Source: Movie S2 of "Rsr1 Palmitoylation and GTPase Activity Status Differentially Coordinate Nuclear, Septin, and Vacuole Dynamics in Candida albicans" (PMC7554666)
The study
The authors delete or mutate Rsr1, a Ras-like GTPase involved in directional growth, in the fungal pathogen C. albicans, and examine how yeast cells and hyphae are organised internally.

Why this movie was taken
To follow nuclei in relation to septum formation in a living, growing hypha lacking Rsr1 (rsr1Δ). The strain carries two tags, both shown in green: Nop1, a nucleolar protein used to mark nuclei (called Nop1-YFP in the text, Nop1-GFP in the caption), and Cdc3-GFP, a septin that marks septin rings. Calcofluor white (2 µg/ml, cyan/blue) stains cell walls and the chitin of primary septa; newly grown wall may not bind it. Single panel; each frame is a maximum projection of a confocal z-stack, taken every 3 min, 34 frames (about 99 min), played at 3 frames per second. No clock or scale bar is visible in the frames seen.

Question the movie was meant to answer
In a hypha without Rsr1, when and where do nuclei divide and move, and how does this relate to the septin structures and septa?

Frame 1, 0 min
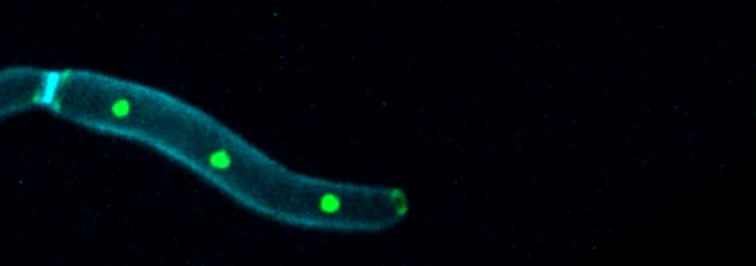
The system is the growing end of a *C. albicans* hypha, a tube that extends by polarised secretion at its tip while septa divide the older tube into compartments. Wild-type compartments normally end up with one nucleus each. Septins assemble near the tip, and a ring is left behind as the tip advances. Accounts differ on where the nucleus divides: it is often described as dividing across that ring, but 1-min imaging of wild type found none of 42 divisions there; the nucleus divided behind the ring, one sister then crossed it tipward, and a chitin septum formed (PMC4767323). Rsr1 helps localise Cdc42 activity, so its loss could disturb where septins assemble or how nuclei are positioned relative to them.

The *rsr1Δ* hypha already departs from one nucleus per compartment: Nop1 marks three well-spaced nucleoli, probably three nuclei, between the rear septum and the tip, with no septin ring or septum separating them. Nuclei probably divided without septation, or one failed to leave, before filming. The rear nucleolus is the smallest, about a fifth smaller in projected area than the other two, so its cycle may lag theirs. The rear septum is built, with strong Calcofluor-stained chitin flanked by Cdc3. At the apex, Cdc3 forms two patches around a dimmer centre, consistent with a small ring seen obliquely. Whether it stays with the tip or becomes a septation site is still open. The compact, rounded nucleoli show no sign of division now.

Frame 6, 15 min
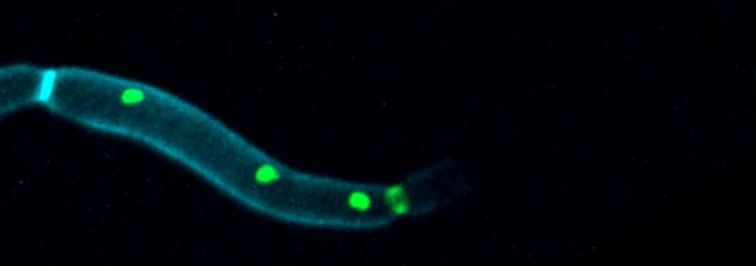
The hypha has restarted or continued apical growth and left its septin ring behind. This settles the earlier question: Cdc3 stays at the old apex, brightening into a broader collar, while faintly stained new wall extends beyond it from about 3 min. The ring therefore now marks a candidate septation site, though it has no chitin septum yet. The new growth also veers from the previous axis, possibly because polarity is less well anchored without Rsr1.

The two forward nuclei advance toward the ring, as tracked by Nop1. The middle one moves furthest, mainly by 12 min, then pauses; the leading one starts after about 6 min and ends just behind the ring. The rear nucleus mostly wavers in place. Such unequal movement suggests active, probably microtubule-based positioning rather than simple bulk flow. None has divided or crossed.

At the rear septum, Cdc3 fades while chitin persists, consistent with septin disassembly after septation.

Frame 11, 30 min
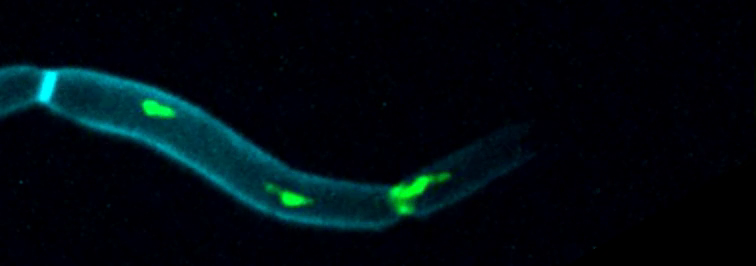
The leading nucleus passes into the septin ring while the other two stay behind it, and by 30 min the leading and middle nuclei are probably entering nuclear division. The leading Nop1 body tapers toward the ring from 18 min, reaches it by 24 min and stretches into the new tube at 30 min, with a thin forward extension. A pointed front suggests pulling from ahead, probably by dynein on astral microtubules. Because Nop1 and Cdc3 share a channel, how much remains inside the ring is unclear.

The middle nucleus moves forward at 27 min, then lies further back, drawn out with a thin rear tail. The rear one drifts toward the old septum, then shifts forward and elongates, but without a thin tail, so pulling on the nucleus could explain its shape as well as early mitosis. Near-simultaneous stretching of the two forward nuclei suggests they share a cell-cycle phase, plausibly through regulators in a common cytoplasm, though no separated daughters are visible yet. Only the leading nucleus has reached the ring; the middle one is about to divide well behind it.

Meanwhile the tip keeps extending, and the ring still lacks a chitin septum.

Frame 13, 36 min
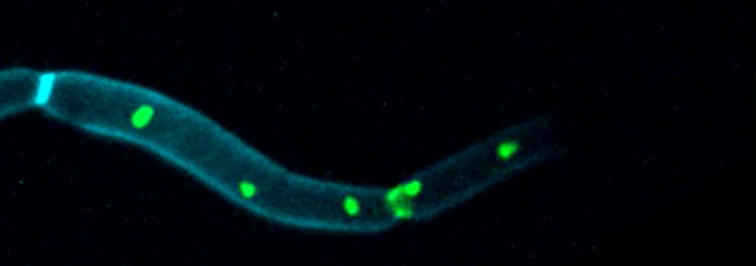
Two of the three nuclei finish segregating their nucleoli almost together. By 33 min the stretched middle and leading Nop1 bodies have each been replaced by two smaller, compact bodies about two hyphal widths apart, and by 36 min the pairs have separated only a little further. Most of the separation falls within one 3-min step, as expected if anaphase spindle elongation pulls the rDNA apart.

The rear nucleus instead rounds up as one body. It began smaller and is still growing, so it most likely runs a later cycle than its neighbours, although the three share one cytoplasm.

By the simplest pairing, the middle nucleus divided wholly behind the ring, with no septin structure between its daughters. Division behind the ring is also what high-frame-rate imaging shows in wild type (PMC4767323), so by itself it is not abnormal. The leading nucleus is the clearer departure: both its daughters appear to lie beyond the ring, one near the tip and one against the ring's tip side. One would have to move back through the ring for that pair to be shared between compartments. Cdc3 persists there without a chitin septum, while the tip keeps extending.

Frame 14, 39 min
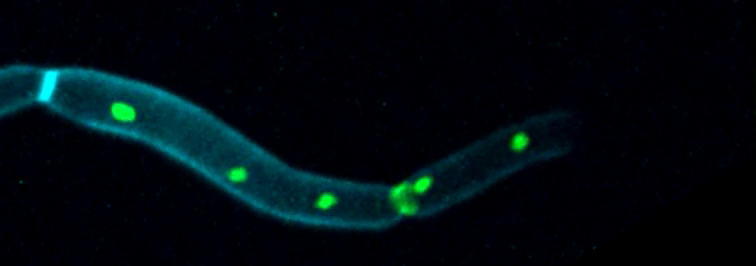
The nuclei are now being repositioned after division, and the septin ring marks where their directions part. All three nuclei behind it shift rearward, toward the old septum, by broadly similar amounts of about half a hyphal width: the front daughter of the middle nucleus furthest, the undivided rear nucleus next, and the middle nucleus's back daughter least. A shared step like this fits cytoplasmic flow or coordinated pulling within the compartment, with small differences added by each nucleus. The middle daughters also end slightly closer together, so a lengthening spindle no longer explains their motion; it has probably disassembled.

Beyond the ring, the leading pair keeps roughly its spacing. The daughter beside the ring moves slightly tipward, and its Nop1 body now stands clearer of Cdc3. Nothing yet moves back through the ring, leaving two nuclei on the tip side.

The rear nucleolus remains single and larger than the daughters, as expected of a nucleus that has not yet divided. Cdc3 persists without a chitin septum as the tip extends.

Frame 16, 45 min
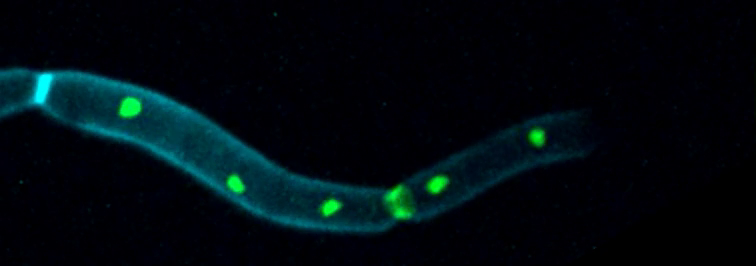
The two daughters of the leading nucleus now travel forward with the growing tube, so neither moves back to share this division between the two sides of the ring. The daughter nearest the ring roughly doubles its distance from Cdc3 by 42 min, then holds there. Its sister keeps a nearly constant distance behind the advancing tip, which suggests that its position is coupled to tip growth, probably through microtubules and dynein or forward-moving cytoplasm.

Behind the ring, nuclei mostly shuttle. The front daughter of the middle nucleus approaches the ring by 42 min, then backs off slightly without entering, while the rear nucleus and the middle nucleus's back daughter shift forward at 45 min. The shared rearward movement at 39 min therefore looks like one phase of shuttling, and the ring does not reliably separate directions of travel.

The rear nucleolus stays large and single, still undivided. With the nucleus clear of it, Cdc3 is still an intact collar without a chitin septum, so septation now trails the first divisions by at least 12 min.

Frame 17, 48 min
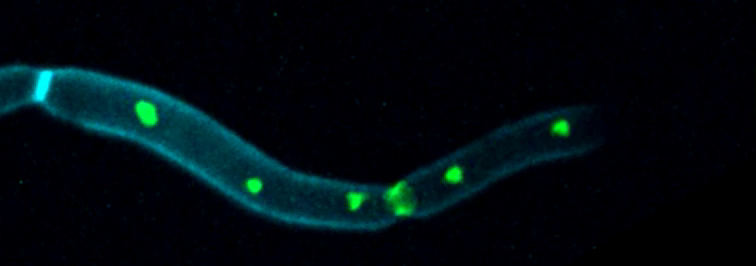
All five nuclei now move forward together, on both sides of the septin ring. Their Nop1 bodies each advance by about a third to half a hyphal width while the Cdc3 collar stays put, so this is not drift of the whole hypha. Together with the shared rearward step at 39 min, this makes cytoplasmic flow a real contributor, perhaps driven by expanding vacuoles behind. Coordinated motor pulling could look the same.

The nucleus nearest the tip gains on the faintly stained apex, so its spacing from the tip is less fixed than I suggested. The front daughter of the middle nucleus comes close behind the ring but does not enter, and the leading nucleus's ring-side daughter moves still further from it on the tip side.

The rear nucleolus remains large and single. Cdc3 persists without a chitin septum, so the passage between the two groups of nuclei is probably still open.

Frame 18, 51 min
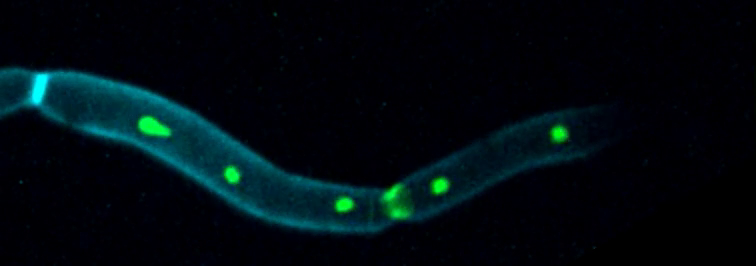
The rear nucleus, still undivided, now changes shape: its Nop1 body stretches into a teardrop with a tail pointing tipward, toward its nearest neighbour. This could be the start of its anaphase, but it also stretched at 30 min and rounded up again, so forward pulling on one side of the nucleus fits equally well. There is still one body.

The shared forward step of 48 min does not persist. Allowing for slight drift of the whole hypha, both middle daughters move rearward, the back one furthest, and the ring-side daughter of the leading nucleus slips partway back toward the ring without entering. The tip-most nucleus roughly holds its place while the apex grows on. These mixed directions rule out one sustained flow and leave room for pulling on individual nuclei.

Cdc3 remains a collar without chitin. A very faint line crosses the hypha just behind it, clearest now but detectable since about 36 min. It shows weakly with both the septin tag and Calcofluor, so it could be a minor septin structure or a thin wall feature; its identity is open.

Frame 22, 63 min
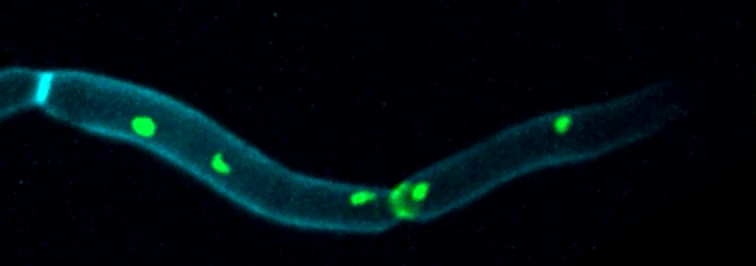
The nuclei swing back and forth without dividing or visibly changing sides of the septin ring. The leading nucleus's ring-side daughter slips back against Cdc3 by 54 min, moves tipward through 60 min, then returns at 63 min; in projection, its Nop1 body overlaps only the ring's tip-side edge. The tip-most nucleus makes the same last steps, falling back most of a hyphal width as the apex grows on, so it is not held at a fixed distance from the tip.

All five bodies shift rearward at 54 and 63 min, by unequal amounts. Common reversals on both sides of the ring suggest that oscillating cytoplasmic flow or a shared microtubule array moves them, with pulling on individual nuclei adding the differences.

The rear nucleolus rounds up, still single, so its teardrop was not anaphase. The faint line behind the ring persists, but the nearest nucleolus reaches forward over it at 60 min before backing off, so it shows no sign of being a barrier. Neither it nor the Cdc3 collar has clear chitin, 30 min after division.

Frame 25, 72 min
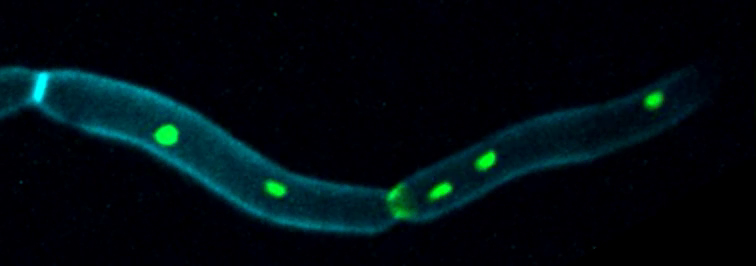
A nucleus now passes through the septin ring without dividing. The front daughter of the middle nucleus moves up behind Cdc3 by 66 min, sits against it at 69 min, and by 72 min its Nop1 body lies clear on the tip side, drawn out along the hypha. The count stays at five, now two behind the ring and three beyond. This crossing, in one 3-min step, shows that the Cdc3 collar still encircles an open passage nearly 40 min after the division, with no chitin septum. The faint line behind the ring is no longer detectable.

The crossing itself resembles wild type, where a sister born behind the ring later travels tipward through it (PMC4767323). What differs is its destination: the tip side already holds two nuclei, so the crossing adds a third instead of supplying the first.

All five nuclei advance, the rear one least and the tip-most one furthest, which gains on the growing apex. Forward cytoplasmic flow probably contributes, although motor pulling could explain the unequal distances. The rear nucleolus stays large and single.

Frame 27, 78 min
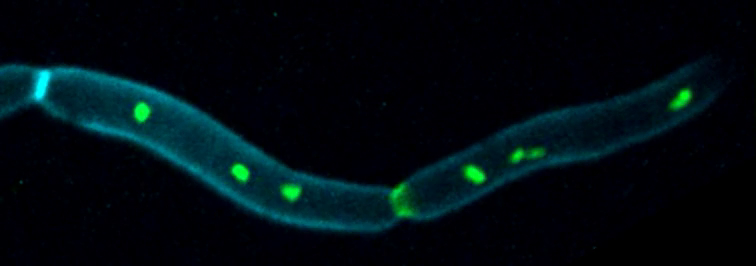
The rear nucleus now divides, about 45 min after its neighbours. Its large Nop1 body stretches at 75 min with a small lobe trailing toward the old septum, and by 78 min it has most simply become two smaller bodies more than two hyphal widths apart. This fast separation fits anaphase. The nucleolus started the movie smallest and grew steadily until it was somewhat larger than its neighbours were before they divided, so the nucleus probably runs a later cycle and need not have skipped a round. Both daughters lie behind the ring, with no septin structure visible between them; the middle nucleus shifts slightly tipward, probably undivided.

Beyond the ring, the newly crossed nucleus catches up with its neighbour by 75 min, so their identities become uncertain. At 78 min one of them has a Nop1 body drawn into two small, dimmer lobes, and the tip-most body is elongated. Mitosis is unlikely, because both nucleoli are still well below the size at which the others divided; pulling on the nuclei or unfolding of the nucleolus could deform them.

The Cdc3 collar persists without chitin, so nuclei keep multiplying without septation.

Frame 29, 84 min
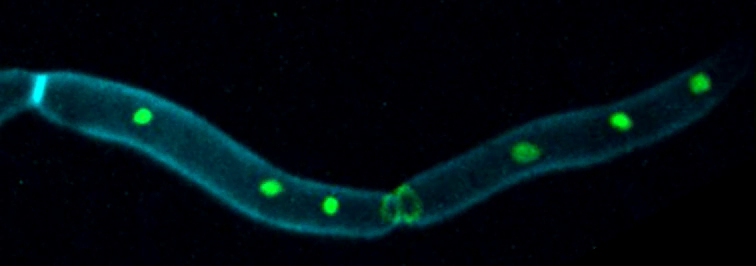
The septin collar now reorganises for cytokinesis: Cdc3 is still one collar at 81 min, but by 84 min it has split into two separate rings. In budding yeast, such splitting accompanies mitotic exit and opens a zone where the actomyosin ring contracts and primary septum is laid down. Any Calcofluor between the rings is too faint to call a septum.

This comes about 50 min after the 33 min divisions but within about 6 min of the rear nucleus's division, which lay wholly behind the ring. Mitotic exit there might have triggered the split through shared cytoplasm. In wild type the ring splits after mitosis once a sister has reached the daughter side (PMC4767323), so the crossing about 12 min earlier, or slow ring maturation, could equally explain the timing.

The six nuclei stay three on each side, without dividing. The lobed and elongated bodies beyond the ring have rounded up or merged into single bodies by 81 min, so those were changes of shape. One nucleus then jumps about two hyphal widths tipward, while its neighbour's Nop1 becomes larger and dimmer, for unclear reasons. The two front nuclei behind the ring advance without crossing.

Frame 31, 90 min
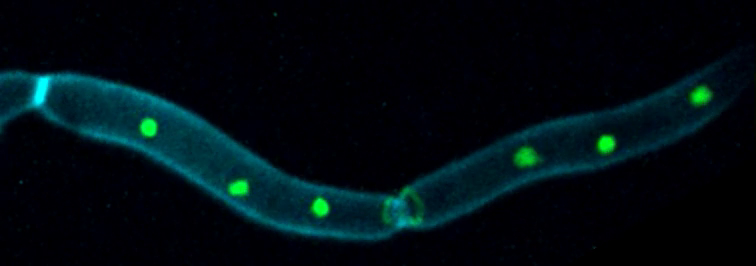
The hypha now begins to build a septum. Calcofluor-stained material appears between the two Cdc3 rings by 87 min and is stronger at 90 min, consistent with chitin synthase laying down a primary septum as an actomyosin ring constricts, though neither protein is labelled. This supports reading the 84 min split as the start of cytokinesis. The stain is still much weaker than at the rear septum, so closure is probably incomplete.

Septation therefore trails the 33 min divisions by nearly an hour. With three nuclei on each side, closure would leave two multinucleate compartments rather than one nucleus in each.

None of the six nuclei divides or crosses. Behind the rings, the two front nuclei move back, the middle one furthest, which evens out their spacing. Beyond them, at 87 min the tip-most nucleus moves forward while its neighbour stretches and moves rearward; both are compact by 90 min. Opposed movements in one compartment favour separate microtubule pulling over bulk flow. The nucleolus nearest the rings stays dimmer, still unexplained.

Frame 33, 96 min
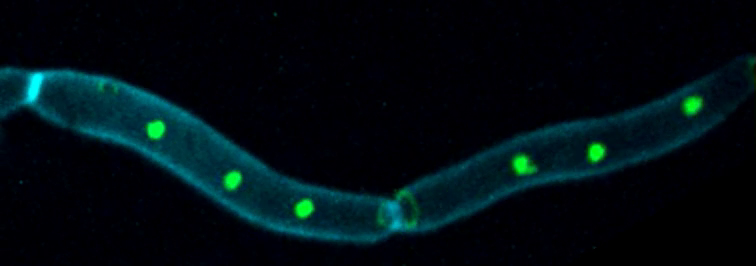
The hypha seems to be preparing its next septin sites while the first new septum is still forming. At the growing end, Cdc3 appears at the field edge by 93 min and is clearer at 96 min, probably a new cap or ring near the apex. Slight drift may have carried it into view, so its assembly time is uncertain. At 96 min, two faint Cdc3 spots, absent at 93 min, also lie on the side wall just ahead of the old septum; they could mark a small ring at a future branch site, but one frame cannot settle this.

Between the split Cdc3 rings, Calcofluor-stained material now spans most of the tube, its centre filling in after its edges, as expected of a septum growing inward. It remains much weaker than at the old septum, so closure is unproven. The Cdc3 ring on the older side of the septum is already dimming, while the tip-side ring holds.

All six nuclei stay three on each side without dividing. Behind the septum, the outer two draw toward the middle one, while those beyond mostly follow the drift. The nucleolus nearest the rings brightens and compacts again, keeping a small lobe, so its earlier dimming was temporary.

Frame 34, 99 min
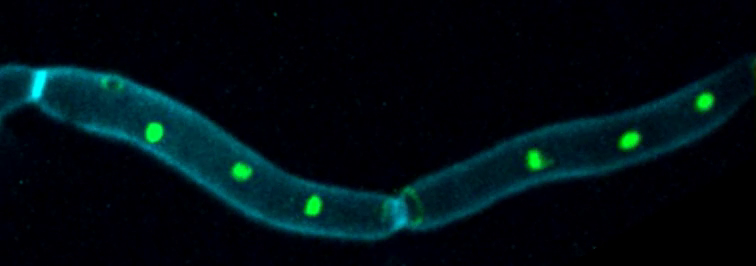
The older compartment is now probably establishing a branch site while the new septum still matures. The two Cdc3 spots just ahead of the old septum persist, brighten and resolve into a small closed ring on the side wall, which supports a real septin assembly there. No bulge is visible yet, so branching remains a prediction.

The split Cdc3 rings are fading, the older-side one furthest, while the Calcofluor-stained septum between them persists. Nop1 keeps its brightness, so this is septin loss, the same order of events seen at the old septum at the start. The new septum is still weaker than the old one, so closure remains unproven.

Beyond the septum, the middle nucleus moves tipward by over half a hyphal width after allowing for drift, its Nop1 body elongating along its path. Its neighbours advance far less, favouring separate motor pulling. The nucleolus nearest the septum keeps a fainter side lobe, so I see no division.

The movie thus ends with three nuclei on each side: in this *rsr1Δ* hypha, nuclei divided out of step, both daughters of the leading nucleus stayed beyond the ring, a third nucleus joined them, and septation began nearly an hour after the first divisions but soon after the last.

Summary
A *C. albicans* hypha grows by polarised secretion at its tip, leaving septin rings at sites of future septa; in wild type, high-frame-rate imaging shows a nucleus dividing behind the ring and one sister crossing it before septation (PMC4767323). This *rsr1Δ* hypha began with three Nop1-marked nucleoli, probably three nuclei, in one compartment. From about 3 min the tip grew on and left its Cdc3 ring at the old apex. At 33 min two nuclei had divided: the middle one behind the ring, and the leading one after entering it, leaving both daughters beyond. The rear nucleus, whose nucleolus was smallest at the start, divided at 78 min. Between divisions the nuclei shuttled, often stepping in the same direction together, probably through cytoplasmic flow plus microtubule pulling, and by 72 min a daughter of the middle nucleus had passed tipward through the ring. Cdc3 split into two rings by 84 min, Calcofluor-stained septum appeared between them from 87 min, and the rings then faded. At 99 min three nuclei lay on each side, septum closure was unproven, and a small Cdc3 ring marked the side wall.

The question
Partly answered. Divisions appear at 33 min and 78 min, two of the three wholly behind the ring (30–36 and 75–78 min). That position, and the tipward crossing of an undivided sister (69–72 min), also occur in wild type (PMC4767323). The clearer departures are three nuclei sharing a compartment on different cycles, a leading nucleus whose daughters both stay beyond the ring (33–63 min), and a third nucleus added there, so both forming compartments are multinucleate. Septin splitting (84 min) trails the first divisions by about 50 min but the last by only about 6 min; in two other *rsr1Δ* movies of this study it came about 15–18 min after the last division. Identities rest on 3-min tracking of nucleoli, become uncertain beyond the ring from 75 min, and Nop1 and Cdc3 overlap inside the ring. One mutant hypha, without a wild-type control, cannot establish that Rsr1 loss is the cause.

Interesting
1. The rear nucleus divides about 45 min after its neighbours despite no visible septum between them. Its nucleolus was smallest at the start and only somewhat larger than theirs before division, so cell-cycle timing is probably partly local to each nucleus; a ploidy difference is less likely but open. The delay is fairly certain, the cause is not. Test with a histone tag for DNA content and a spindle marker.

2. Septin splitting waits for about 50 min after the first divisions and follows within about 6 min of the last, although that one happened far from the ring. The ring might respond to the last mitotic exit in shared cytoplasm, to the crossing 12 min earlier, or simply mature slowly. Confidence is low from one event. Test by imaging Cdc14 or mitotic-exit-network reporters with Cdc3 in many hyphae, or by laser-ablating the late spindle.

3. A small Cdc3 ring forms on the side wall near the old septum at 96–99 min. It may mark a branch site chosen without Rsr1. I am fairly confident of the ring, but branching is unseen. Test with longer imaging of Cdc3 alongside an active-Cdc42 reporter.

